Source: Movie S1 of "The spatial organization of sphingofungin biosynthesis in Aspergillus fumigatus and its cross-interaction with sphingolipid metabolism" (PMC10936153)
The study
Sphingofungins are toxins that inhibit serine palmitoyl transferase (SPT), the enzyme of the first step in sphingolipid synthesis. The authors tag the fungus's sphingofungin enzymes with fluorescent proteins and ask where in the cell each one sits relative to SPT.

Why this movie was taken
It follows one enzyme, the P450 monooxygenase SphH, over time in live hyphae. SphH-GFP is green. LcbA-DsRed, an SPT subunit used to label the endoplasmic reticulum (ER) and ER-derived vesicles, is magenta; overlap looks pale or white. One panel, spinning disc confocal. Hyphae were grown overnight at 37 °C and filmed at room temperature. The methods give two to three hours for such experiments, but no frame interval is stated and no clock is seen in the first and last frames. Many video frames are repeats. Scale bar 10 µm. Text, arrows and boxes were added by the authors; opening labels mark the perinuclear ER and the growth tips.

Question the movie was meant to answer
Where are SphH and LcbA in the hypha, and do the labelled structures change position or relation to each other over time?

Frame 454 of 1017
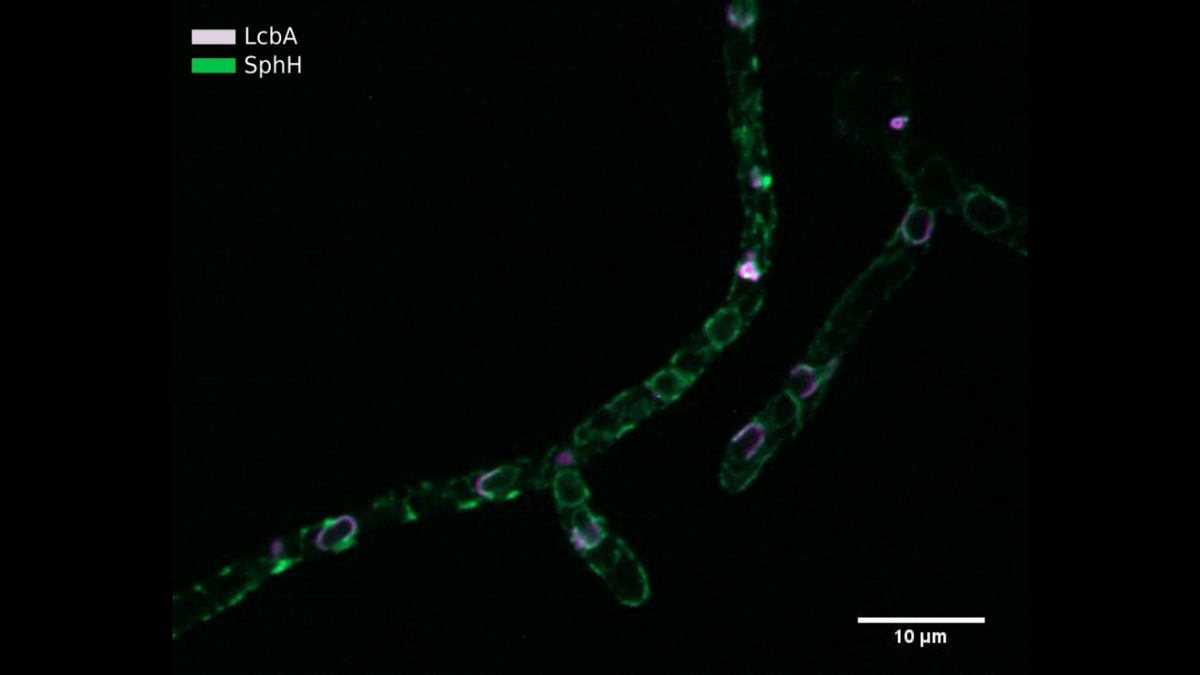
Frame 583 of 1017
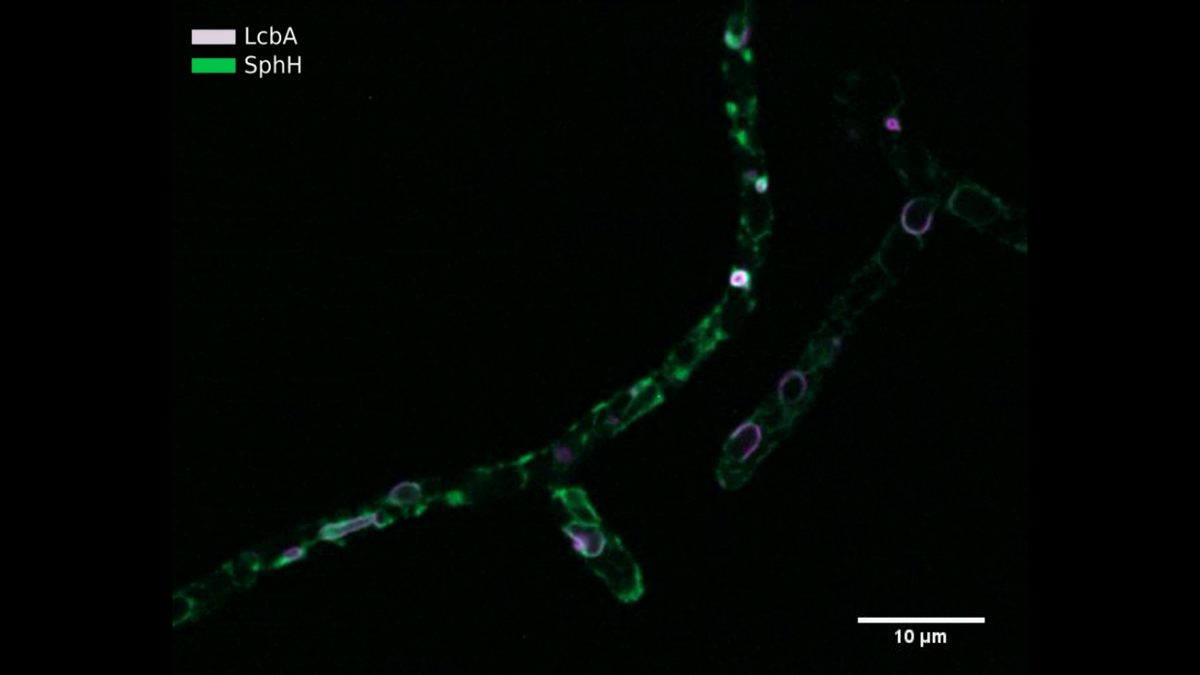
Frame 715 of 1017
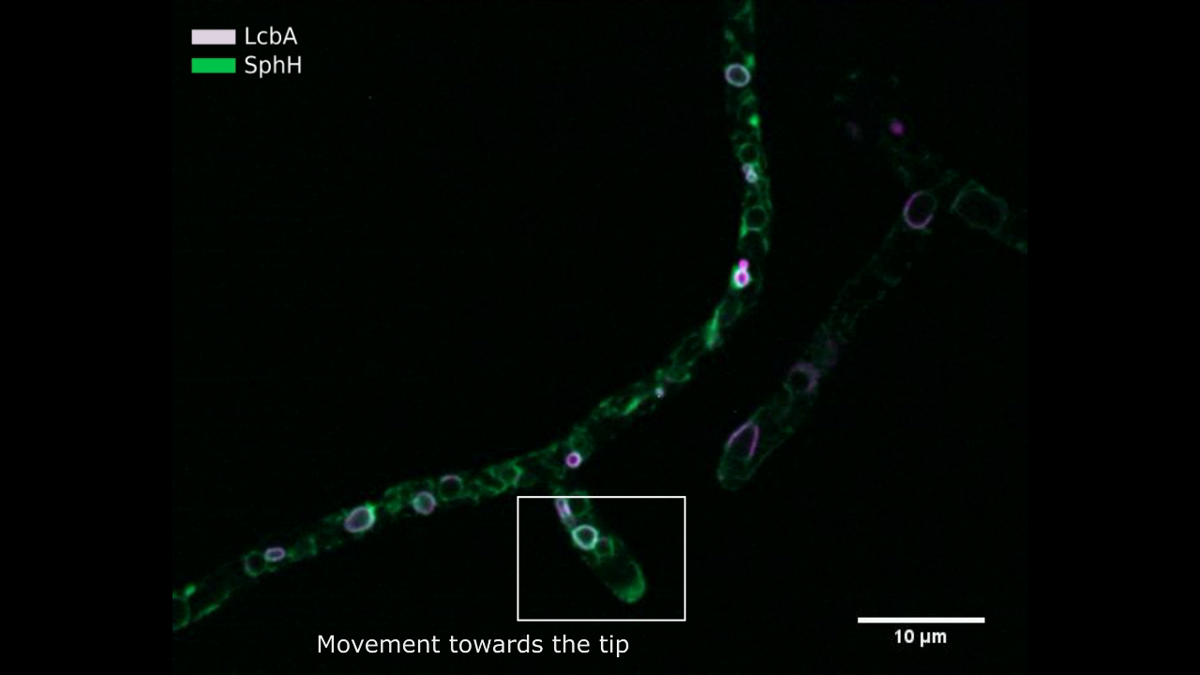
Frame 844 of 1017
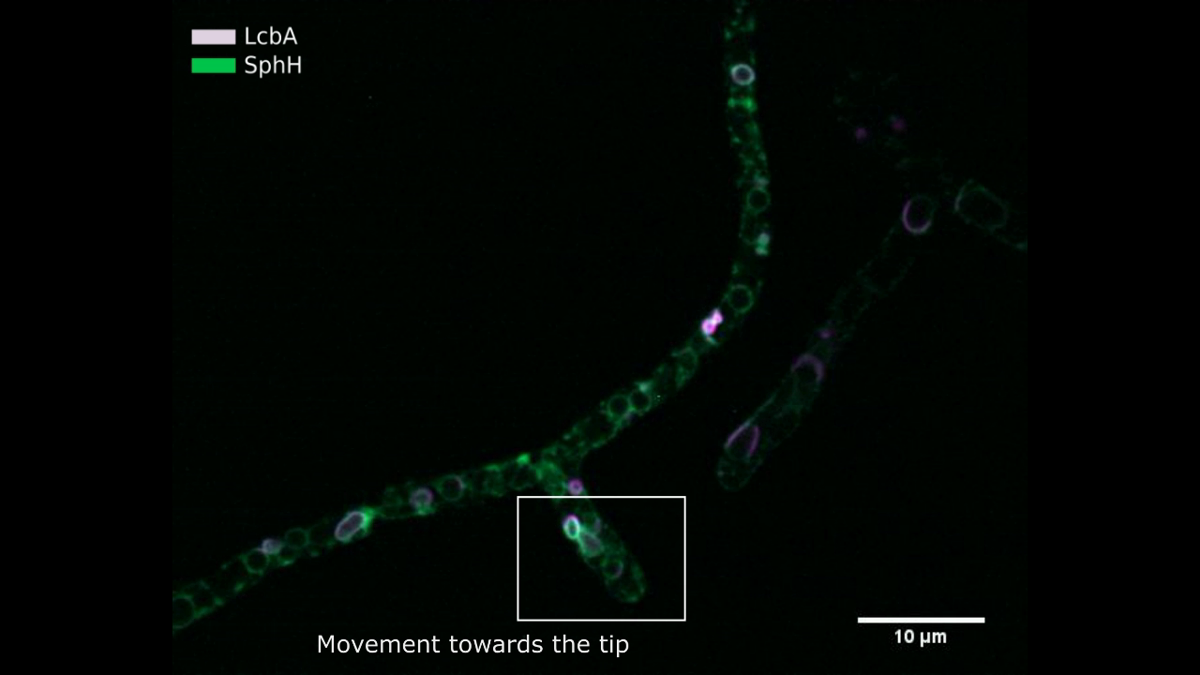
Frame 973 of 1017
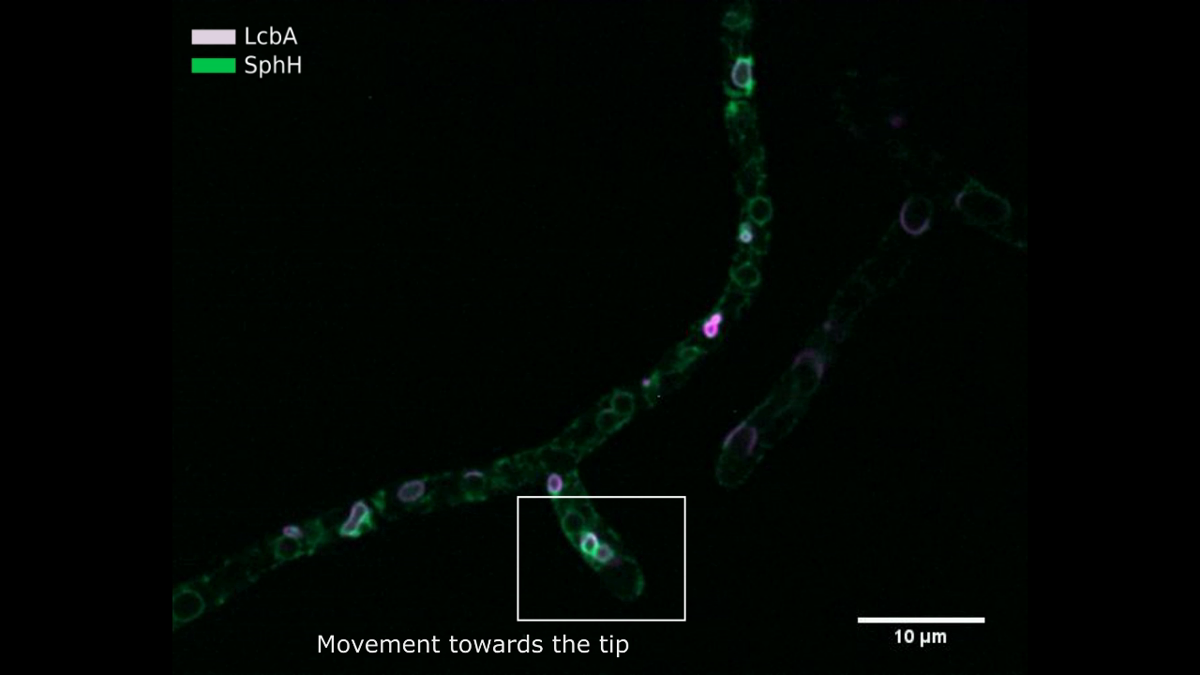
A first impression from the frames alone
The small rings look too numerous for one round of nuclear division. Seen: before the event only about three envelopes are clear in the lower arm. By about frames 696-715 roughly eight small rings, often about 2 µm across, line up there, and paired rings follow upstream. Inference: one synchronous mitosis should at most double the nuclei, so some rings are probably something else: vesiculated ER, ER around vacuoles, or nuclei that were out of focus before. This weakens the mitosis reading in my notes and points to ER fragmentation, possibly from stress. The counts are from a single plane and approximate.

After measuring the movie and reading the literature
The surplus rings are two different membrane bodies
In one fungal hypha, two clear nuclear outlines were replaced by seven small rings of two kinds: four dim rings, which could be daughter nuclei, and three bright ones, of which two carry most of the membrane enzyme label that the old nuclear outlines had; no DNA was imaged, so their identity is untested.

What cannot be tested comes first: this movie has no DNA label and one focal plane, so no ring can be proved to be a nucleus. Two checks also went against a simple division. The branch tip hardly grows (about 0.8 µm over half the film, then nothing), and dim rings did not double in the branch.

The first reader's observation stands. In about 28 µm of the lower arm, two clear envelopes, one LcbA body and one doubtful outline are followed at frames 683-695 by seven closed rings. The automatic counter confirms that large rings vanish and smaller ones return, but not the total of seven. There is no splice in the window.

The reader inferred that some rings are not daughter nuclei. That is supported as far as label goes. The rings fall into two classes: four dim (about 1.6 µm, rim LcbA/SphH 0.12-0.40) and three bright (0.57-0.96). The LcbA shares of the two old envelopes, 32 and 22%, resemble those of two bright bodies afterwards, 42 and 23%, with an unchanged total. In the branch the LcbA-rich envelope, 67-69% of local signal, is followed by a bright ring with 65%. So in 3 of 3 LcbA-rich envelopes the label ends on a bright body. The LcbA-poor branch envelope left none that I could identify.

The further step, that the surplus weakens mitosis and points to ER fragmentation, does not follow from the count. Without the bright bodies, dim rings go from 2 (perhaps 3) to 4 in the arm, and from 2 to 3 and then 2 in the branch: never above double. An Aspergillus nucleus is also known to give more than two compartments, because the envelope pinches twice and leaves a nucleolar remnant. A. fumigatus nuclei shrink at division, and one still in the paper shows a small bright LcbA ring without clear histone signal. The change spreads from nucleus to nucleus.

I put division with leftover LcbA-rich bodies at about 50% and stress vesiculation at about 28%. Growth arrest, slowness and lasting bodies favour stress. Bright bodies also existed at frame 1, so some may be detached rather than new, and Fig S3 raises the chance that the DsRed tag affects brightness.

This is one event in one hypha; 0 of 4 other movies show it, and only one could have. The paper names the bright bodies ER-derived vesicles and, where I read it, mentions neither division nor their origin. H1-BFP with LcbA-GFP in z-stacks, at low and high light, would decide.

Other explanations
1. Stress- or light-induced vesiculation of envelope and ER (first reader's preference), about 28%. For: branch tip essentially not growing, bleaching, persistent bodies, no doubling in the branch, multi-lobed intermediates. Against: stepwise spread, LcbA total kept, neighbour in the same light does not do it (weak control: dimmer, perhaps dead or unfocused). In A. nidulans reductive ER stress aggregates ER strands, a different picture, but only one kind of stress.
2. Vacuoles outlined by ER as the dim rings, about 10%. For: dark centres, no DNA or vacuole marker. Against: smooth closed rims of similar size, some with LcbA crescents. Not excluded.
3. Nuclei moving into plane or along the hypha, about 10% as main cause. For: single plane, about 6 µm moves, and an ill-defined outline before. Against: 2.5 µm envelopes vanish and 1.6 µm rings appear in arm and branch within the same period.
4. Display or splice artefact, under 2%.

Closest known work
Nearest, opened (passages): PMC4492595, A. nidulans mitosis with double envelope abscission, two daughters plus a central nucleolar structure, with Src1 on daughters and Erg24 on all three. Same: extra compartment, unequal membrane composition. Left as new here: a long-lived body carrying most of a sphingolipid enzyme's label, in A. fumigatus, and only if the event is mitosis.
PMC3691152 (opened, passages): peripheral ER unchanged in A. nidulans mitosis; ER stress aggregates strands; cites Ukil et al. for a remnant later disassembled (Ukil not found, not read). Differs: here the peripheral SphH strands do look reorganised.
PMC7345704 (opened, passages): A. fumigatus H1-GFP nuclei shrink at division, mitosis every 60-75 min; no envelope marker in passages read.
PMC8491657 (abstract only): unequal division of the nuclear envelope in fly neural stem cells.
PMC10936153 (source, opened).

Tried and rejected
Automatic ring counter: reliable only for clear round rings; does not reproduce the count of seven; branch output invalid after 705 because of the box. Red sums after 705: include the box. LcbA change index: noisy where nuclei move, including the neighbour before 450. Last tip-position value: failed. Movies S3-S5: not countable. First draft said 'one new bright body per old nucleus'; withdrawn because the LcbA-poor branch nucleus left none identified.

